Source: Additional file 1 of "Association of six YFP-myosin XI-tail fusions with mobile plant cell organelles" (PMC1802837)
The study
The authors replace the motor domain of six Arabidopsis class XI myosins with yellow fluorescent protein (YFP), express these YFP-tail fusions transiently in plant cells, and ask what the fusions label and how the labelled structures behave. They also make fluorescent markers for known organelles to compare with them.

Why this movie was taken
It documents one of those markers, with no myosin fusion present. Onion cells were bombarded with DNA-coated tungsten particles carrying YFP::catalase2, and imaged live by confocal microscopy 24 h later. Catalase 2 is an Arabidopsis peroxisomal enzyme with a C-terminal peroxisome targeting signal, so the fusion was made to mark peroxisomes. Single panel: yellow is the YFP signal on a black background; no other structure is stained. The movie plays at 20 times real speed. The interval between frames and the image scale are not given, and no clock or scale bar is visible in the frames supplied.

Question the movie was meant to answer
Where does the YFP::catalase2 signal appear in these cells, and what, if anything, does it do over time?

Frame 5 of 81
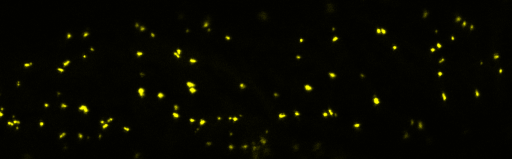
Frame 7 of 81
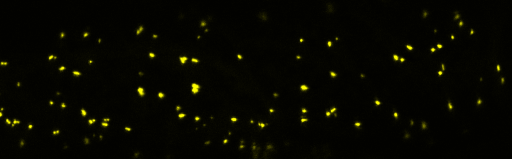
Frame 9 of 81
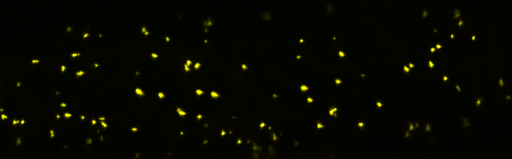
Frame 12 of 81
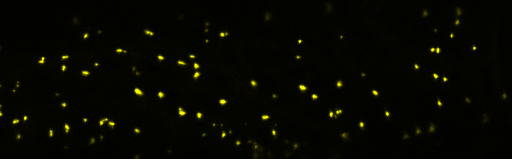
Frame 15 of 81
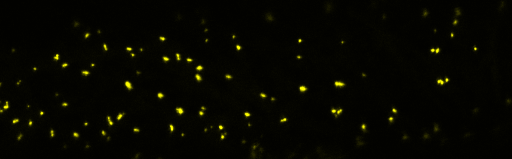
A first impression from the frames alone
The same small site repeatedly holds, docks and rotates different peroxisomes. Seen: a peroxisome creeps into this place and waits in frames 5-14. Another joins it at frame 15, and the pair swings upright, opens and leaves by about frame 20. Much later, around frames 41-57, other peroxisomes stop at almost the same place, form an upright pair or column above the large resting body, and leave. The notes describe these as separate encounters and do not connect them as reuse of one place. Inference: a local tether, an actin crossing or an endoplasmic reticulum junction could capture organelles and turn them onto another track. Reuse by chance in a crowded cell is the main alternative.

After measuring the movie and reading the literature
Peroxisomes twice pause at one small site
In one onion cell, peroxisomes stopped twice at almost the same spot beside a busy traffic route and turned around each other, but only two visits were seen and the tests do not show that the spot itself catches or turns them.

Two visits to one site in one cell is the whole count. The tests that would show a cause, actin or ER imaging, a map of turning by position and a null for this site alone, were not or could not be run.

The event itself is real. A peroxisome moved to (338,83) and waited through frames 9-15; a second came from the lower left, the two turned near-upright and parted by frame 20. The spot stayed empty in frames 18-41. A large peroxisome with a small companion then slid in from the left, dwelt at (340,81) in frames 43-53 and left to the right. The centres are 2.5 px apart, less than half a peroxisome's width, and fixed bodies show no drift.

Some details change. In frames 5-8 the first peroxisome was about 8 px away, and the later column is one travelling pair above the resting body. The companion turns about 380 degrees clockwise over frames 38-57, some 140 of them during the dwell. Turning began before the dwell point and continued afterwards. Automated tracking finds 25 of 58 close pairs in the cell turning more than 90 degrees, unchecked by eye.

Is reuse more than chance? Among 241 dwells, 34 pairs lie within 4 px, against 29.3 ± 5.7 when dwells are placed along their own paths; other settings agree. That null over-weights parked frames, so it can miss a modest effect; ten planted strong sites were always detected. Against my reading, p is 0.035 at 6 px, free jitter shows clustering (p 0.002-0.022 at 4-10 px), and 4 of 5 other movies exceed the null at some radius, including the other peroxisome movie. Broken tracks could produce this, but I did not exclude a weak preference for certain places.

The site lies on a short side route about 12 px from a main diagonal stream. Ordinary pausing on shared routes is the best account (about 65%); a passive local feature that favours pauses is a serious rival (about 30%); active capture and turning has little support. All three causes are inference, because only peroxisomes were labelled.

The paper reports only mean motility (Figures 1 and 4). PMC3721060 already describes peroxisomes stopping, turning, oscillating near ER junctions and leaving on fast strands; PMC3402901 cites pauses at microtubules. Use of one point in turn by different peroxisomes is what I did not find in a limited search. Long recordings with ER and actin labelled would settle it.

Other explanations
1. A persistent passive feature (strand or actin junction, ER junction, microtubule crossing) where pauses are more likely: about 30%. For: 2.5 px agreement after 24 empty frames, nearness to a route junction, the 6 px and jitter excesses and the excess in 4 of 5 other movies. Against: 2 visits, site chosen after the fact, no excess at 3-4 px on own paths in this movie, no second label.
2. A site that captures and actively turns organelles: about 3%. For: about 140 degrees of turning during the episode 2 dwell and a turn in episode 1. Against: the turn in episode 2 began at frames 39-41, 7-10 px before the dwell point, and went on after it; of 58 close pairs in the cell 25 turned more than 90 degrees and 8 more than 180, though those were not checked by eye and may include track swaps. Whether turning is faster at the site was not tested.
3. Artefact (drift, repeated frames, tracking): about 2%. Against: both episodes are plain in raw frames and fixed bodies stay put. Contact in one confocal plane could still be overlap in depth.

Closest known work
Nearest, PMC3721060 (opened at passages): plant peroxisomes stop and go, twist and turn back, oscillate beside ER junctions, then are drawn into a fast strand and leave; peroxisomes also circle within ER during recovery from latrunculin. Same: pausing at a network point, turning, joining a fast strand. Differs: ER imaged; no test, in the passages read, of one point used in turn by different peroxisomes. What is left as new is only that repeated use, here 2 visits.
PMC3402901 (review, opened at passages): cites Hamada et al. 2012 for peroxisomes, Golgi and mitochondria pausing at microtubules, and Nebenführ et al. 1999 for Golgi stop-and-go with twisting. Neither primary paper was opened.
PMC13680970 (opened at passages): runs and pauses of plant organelles, pauses assumed to be random diffusion; no site map seen.
PMC13012880 (opened at passages): peroxisome motility against actin; no pause sites seen.
PMC3953408 (opened at passages; abstract): circular actin bundles turn mitochondria round in root hairs; different organelle and scale.
PMC5461480 (abstract only): myosin Va cargo meeting actin intersections in vitro.

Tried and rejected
A first linking run broke tracks badly (1,230, median length 2) and was replaced by a higher threshold and gap closing (725 tracks). Breaks remain, so some 'different tracks' may be one peroxisome. Three nulls disagree: nearby route pixels expect more reuse than seen, own paths about the same, free jitter less. Route pixels favour crowded strands; jitter moves points off routes; own-path sampling over-weights parked frames. With dwells that moved both before and after (136), nothing exceeds the nulls at 3-4 px; jitter at 10 px gives p 0.047. With dwells of at least 8 frames (109), jitter gives p 0.022 at 6 px and 0.007 at 10 px. Mean and percentile projections show no separate structure I could identify at the site. No time or length scale was given, so no speeds were computed.

